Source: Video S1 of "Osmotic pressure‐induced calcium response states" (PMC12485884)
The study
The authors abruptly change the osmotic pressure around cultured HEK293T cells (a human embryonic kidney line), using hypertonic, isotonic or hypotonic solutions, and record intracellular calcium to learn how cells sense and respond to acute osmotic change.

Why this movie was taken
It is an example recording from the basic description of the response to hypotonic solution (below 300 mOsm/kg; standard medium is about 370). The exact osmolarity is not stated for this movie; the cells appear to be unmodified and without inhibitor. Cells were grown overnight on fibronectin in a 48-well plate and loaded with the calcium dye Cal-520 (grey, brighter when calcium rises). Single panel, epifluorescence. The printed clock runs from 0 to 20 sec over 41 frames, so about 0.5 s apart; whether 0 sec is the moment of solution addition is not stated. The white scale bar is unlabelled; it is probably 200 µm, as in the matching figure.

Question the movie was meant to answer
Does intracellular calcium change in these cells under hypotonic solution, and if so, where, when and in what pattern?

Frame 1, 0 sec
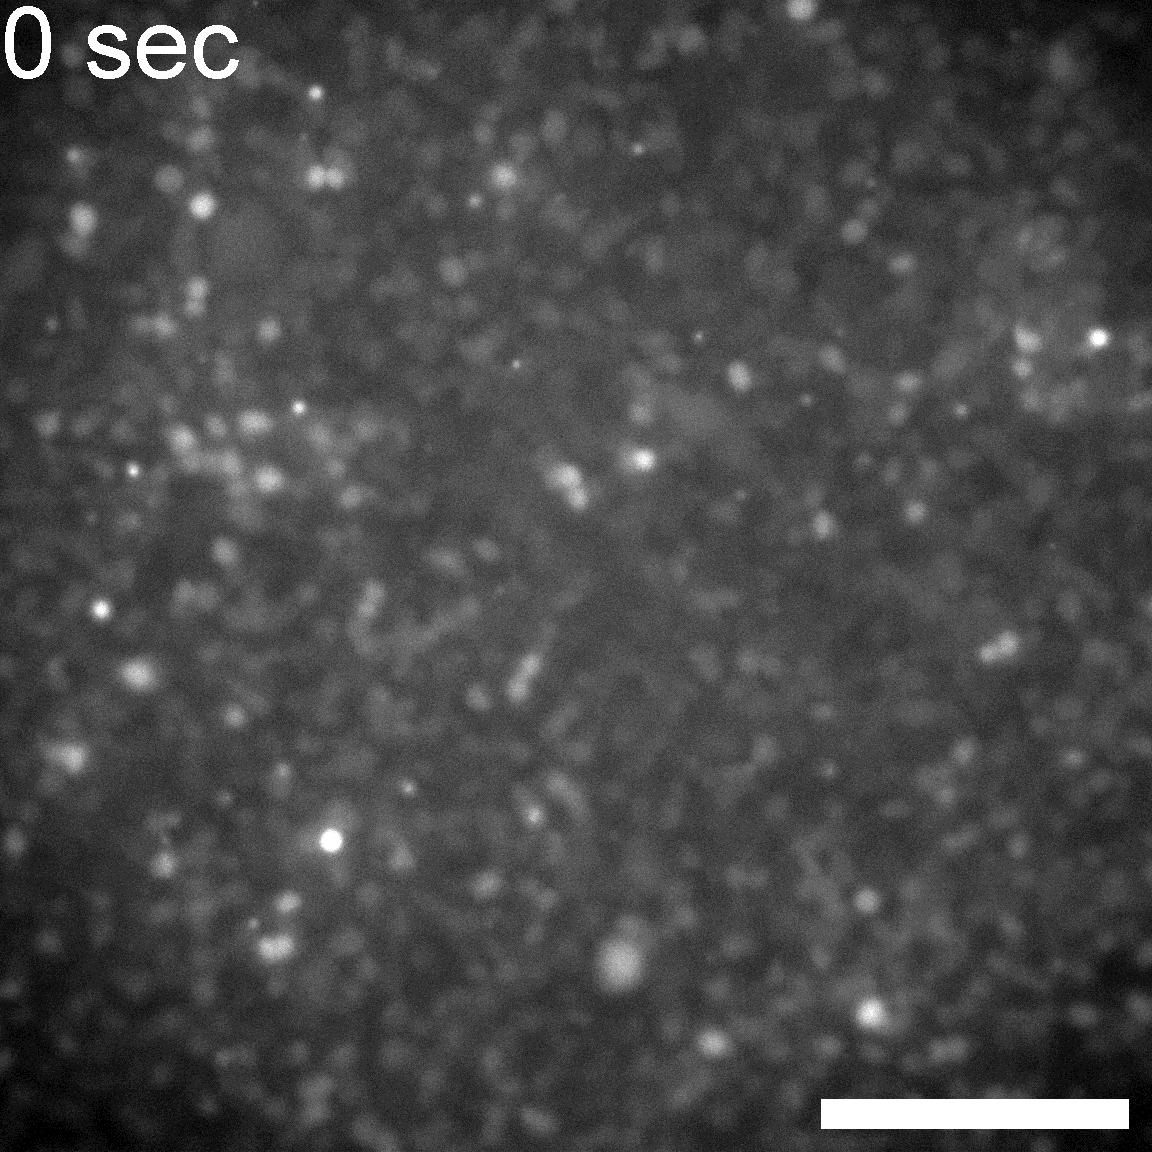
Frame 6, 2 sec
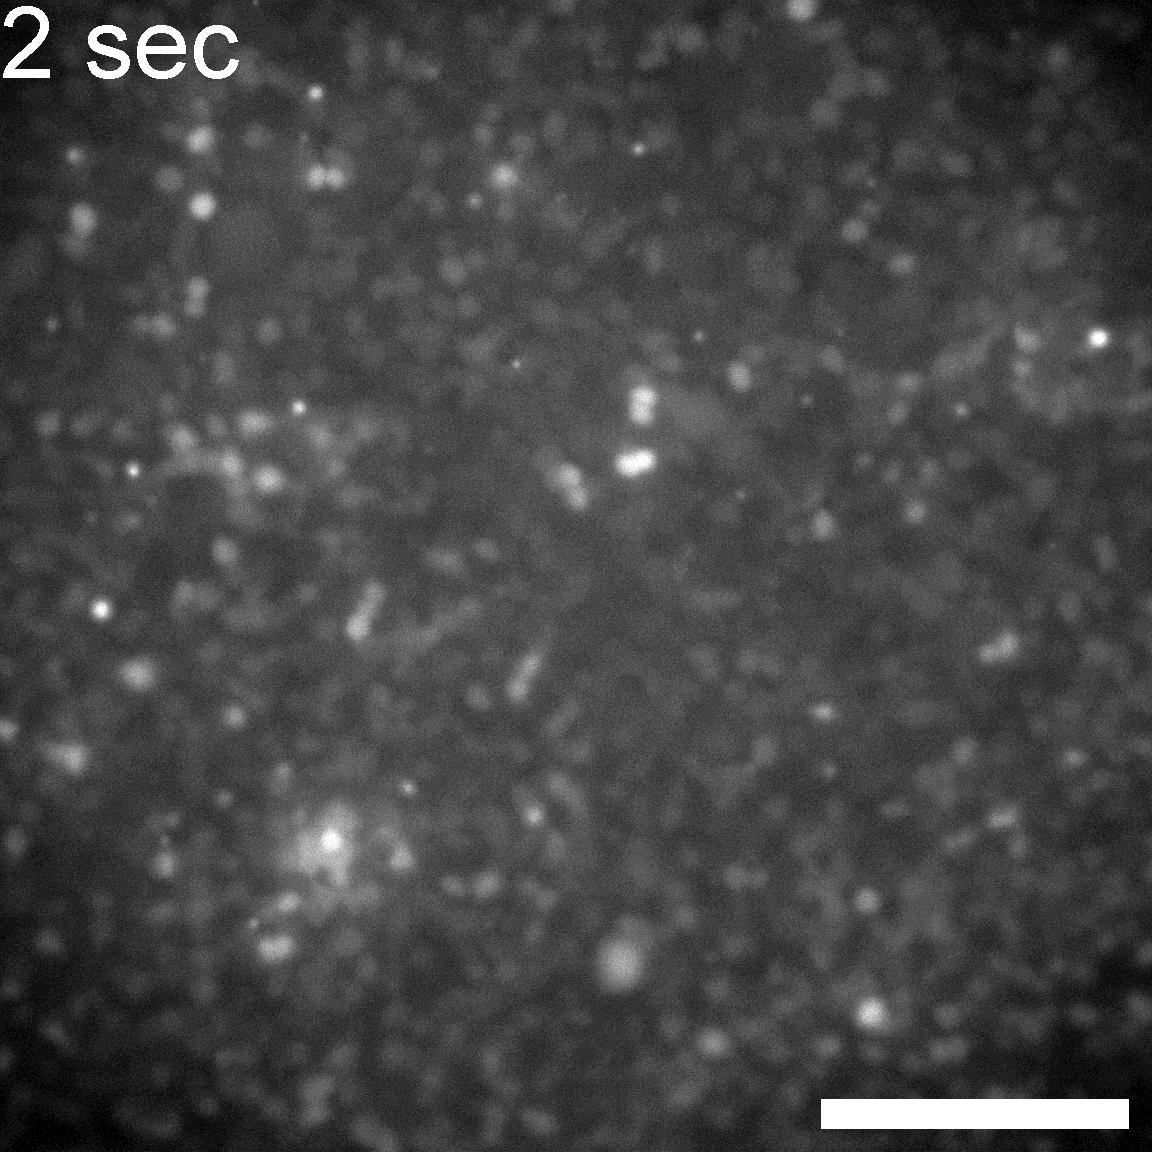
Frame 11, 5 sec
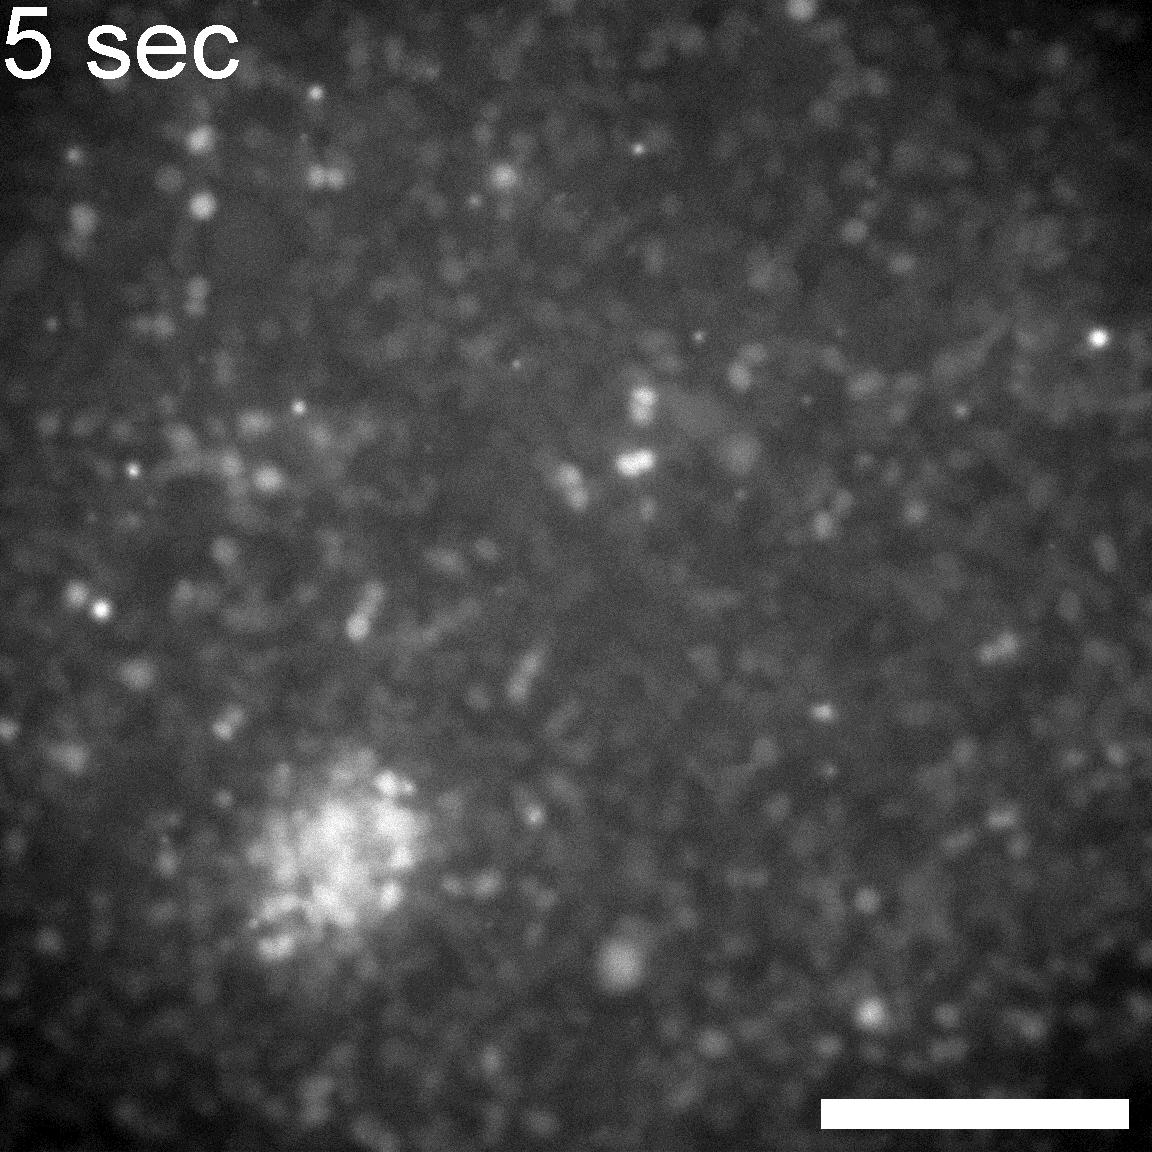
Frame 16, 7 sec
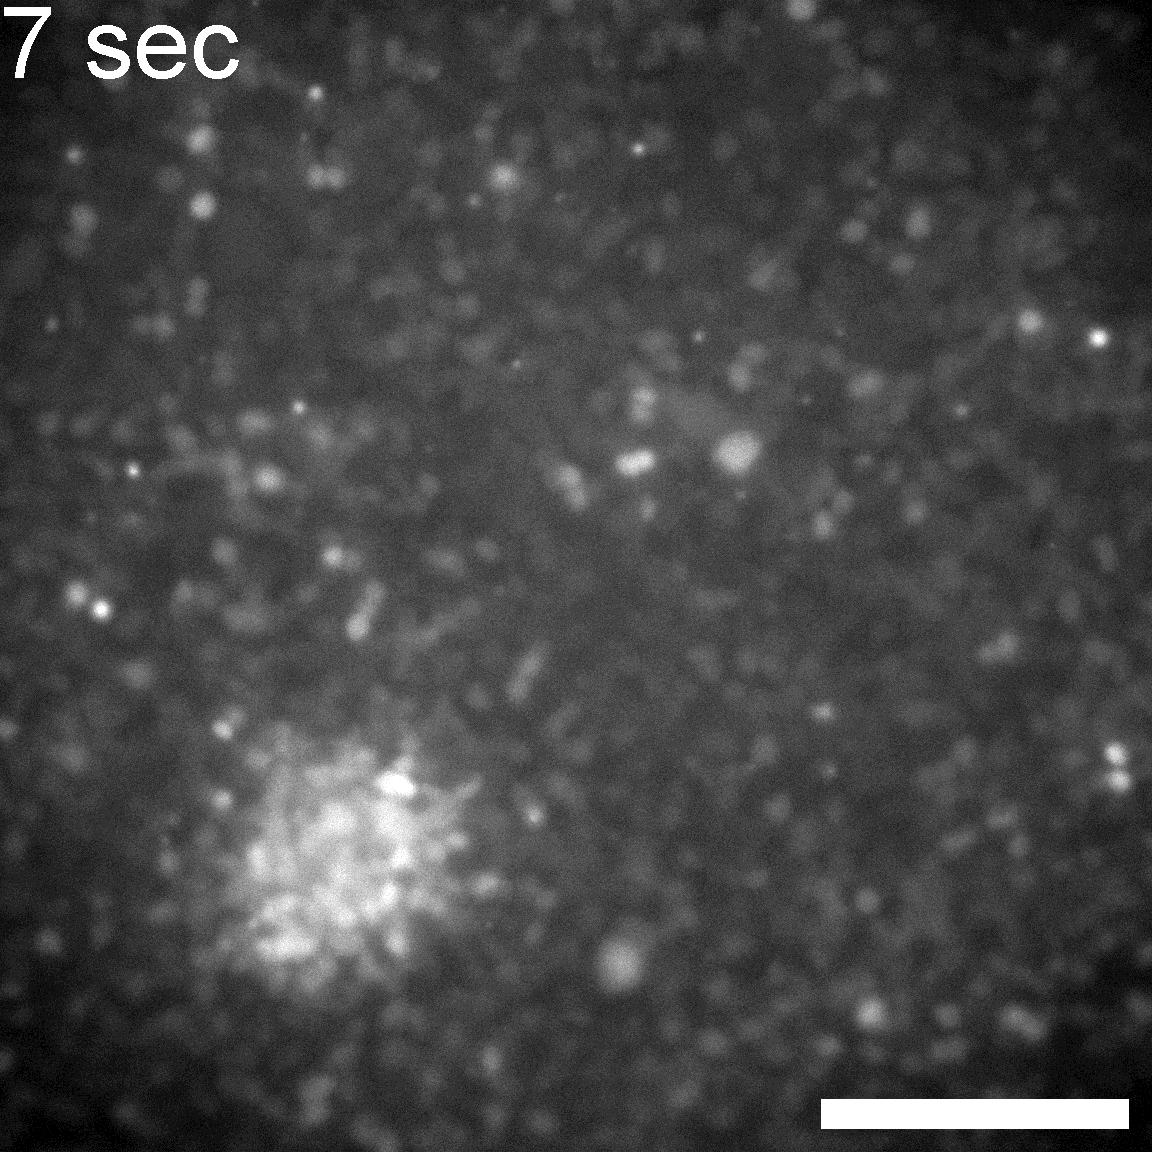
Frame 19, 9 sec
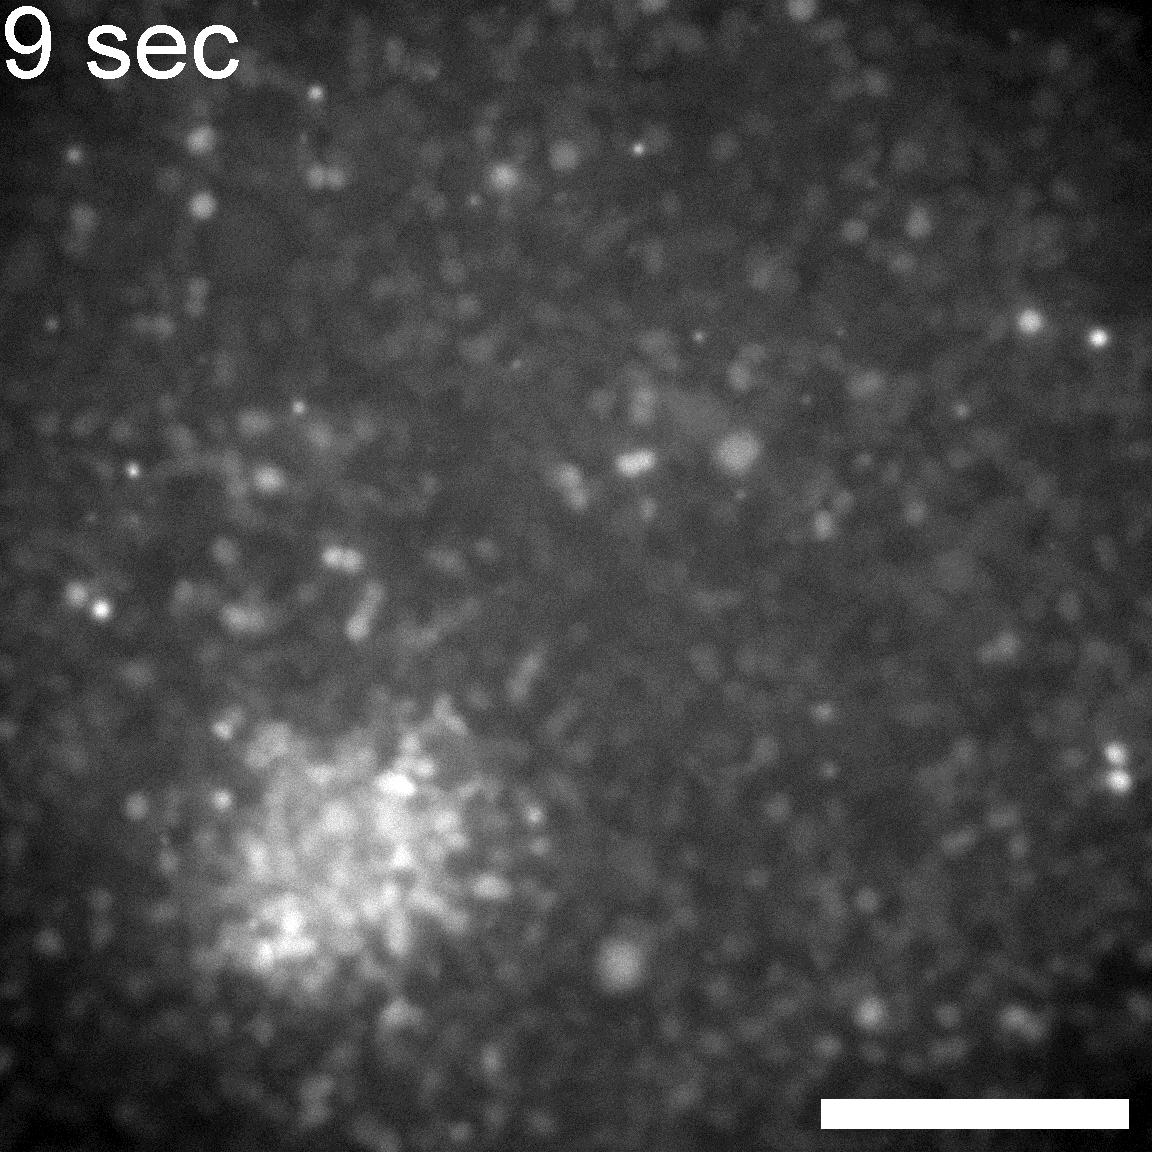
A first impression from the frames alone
The bright body at the origin fades as its neighbours switch on. Frames: the body is at the display ceiling at 0 sec, dims from about 1-2 sec and no longer stands out by about 5 sec, while the first responders surround it in a lobed group. Inference: one failing cell may lose dye and ATP together and ignite the wave. Alternatives are a pioneer cell ending its own transient, or a dying or extruding cell signalling to its neighbours, as known in other epithelia. Its bright state before the wave suggests that it was already unusual.

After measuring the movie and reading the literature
Wave starts at a bright body already fading
In the one recorded wave, a small round very bright body at the start of the wave is already losing its light before its neighbours clearly switch on, as a leaking cell might, although no test in the movie separates that from a cell ending its own calcium pulse.

What could not be tested comes first: no leak marker, second dye, ATP imaging or second movie is available, so why this body fades is unknown. The claim rests on one body in one wave.

The calcium wave starts around a small, round, very bright body that is going out as the wave comes in. It is clipped at the display ceiling in frame 1, is about 9 µm across, and loses light from the first interval: saturated pixels run 200, 173, 144, 108, 75, 52 over frames 1-6. A clipped fit gives a time constant near 1.7 s. It does not move or blur, and other compact bodies hold steady. Fitted the same way, it is the only one of 64 bright objects to lose over 70% by frame 7, and the only one of 15 compact objects to lose over 30%.

Its neighbours clearly rise later. Cells touching its south and southwest side rise at frame 3 and the rest at frames 4-5, with about 40% or more of the fitted body signal already gone. A faint halo exists in frame 1, so the event was under way. Afterwards the spot stays dimmer than its surroundings and does not relight.

A leaking cell would look like this, and I give it about 45%. The front slows as it grows, with radius squared proportional to time (timing error 0.09 s, against 0.40 s for constant speed). But a point-source model at free-ATP diffusion did worse than constant speed (0.77 s), which counts against the simple version. Escaped dye cannot be the wave: by frame 9 the surroundings gained about 18 times what the body lost.

The main rival, about 33%, is a pioneer cell ending its own calcium pulse. An ordinary cell also fades in seconds with no wave around it, and the paper's gap-junction blockers stop the wave while its PLC and IP3-receptor inhibitors do not.

The paper shows the body in Fig. 2A and says activation starts in one cell, but does not mention its prior brightness, fade, lysis or ATP. Its plotted traces have four time points and no single cells. In the 120 mOsm stills one of two very bright bodies lies at a wave origin and the other does nothing. Osmotic lysis of single fragile A549 cells with ATP bursts is published (PMC8307140). What remains new is one HEK293T example. Propidium iodide with a calcium-insensitive dye would decide it.

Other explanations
1) Pioneer cell ending its own calcium transient and passing the signal through gap junctions: about 33%. For: the paper's inhibitors; ordinary cells can fade within seconds, for example (331,269) 146 to 107 in 2.5 s and 74 by 7 s; fastest windows in other objects have tau 1.7-2.2 s. Against: in matched fits no other object of 64 fades this much; wave-core cells decay with tau 6-7 s.
2) Apoptotic or extruding cell signalling before rupture: about 10%; round shape fits, no marker.
3) Coincidence, a dead cell or debris above an unrelated initiator: about 10%. For: the first responders are to one side, and static bright bodies are common (14 of 15 compact ones do not fade). Against: the only strongly fading compact body is at the only large wave.
4) Saturation, bleaching, drift or defocus: under 2%. The rising background lowers the fitted amplitude later: an object inside the wave, (903,287), falls to 0.67 at frame 7, but its neighbours (946,280) and (947,269) hold 0.84-0.88, and the body already falls at frame 2, before the background rises.
Fading is not sufficient: the surroundings of (331,269) fall from 82 to 66, with no wave; (498,350) halves with none.

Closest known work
Nearest, PMC8307140 (opened at passages): hypotonic shock lyses single fragile A549 cells, seen as point bursts of ATP co-localised with propidium-iodide-positive cells, about 17 fmol per cell. Same idea: rare single cells failing osmotically as point sources. Differs: ATP luminescence in A549, made frequent by serum starvation. Left as new: only that, in one HEK293T hypotonic wave, a fading bright body is seen at the origin ahead of its neighbours.
PMC2857883 (opened): waves from scrape-injured A549 cells carried by released nucleotides, not blocked by glycyrrhetinic acid; no osmotic trigger.
PMC5640625 (opened): astrocyte waves, near part by gap junction, far part by diffusing ATP; mechanical stimulus.
PMC12153901 (opened): review; cites Takeuchi 2020 (calcium wave and extrusion, not opened).
PMC10657445 (abstract opening only): swelling activates NINJ1.
Memory only, untested: Arcuino 2002, point-source ATP bursts in astrocytes; not found in a check.

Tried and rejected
Drift, defocus, bleaching and saturation as the cause of the fade (rejected). Escaped dye as the whole neighbour signal (rejected). Fade speed as proof of dye loss (not proof: other objects have fast windows; matched fit still ranks the body first). Free-ATP point-source model as proof (came out against). Object (340,1025) as a matched fade (not clean: a new rounded bright body appears beside it from about frame 16). First script failed on an import.

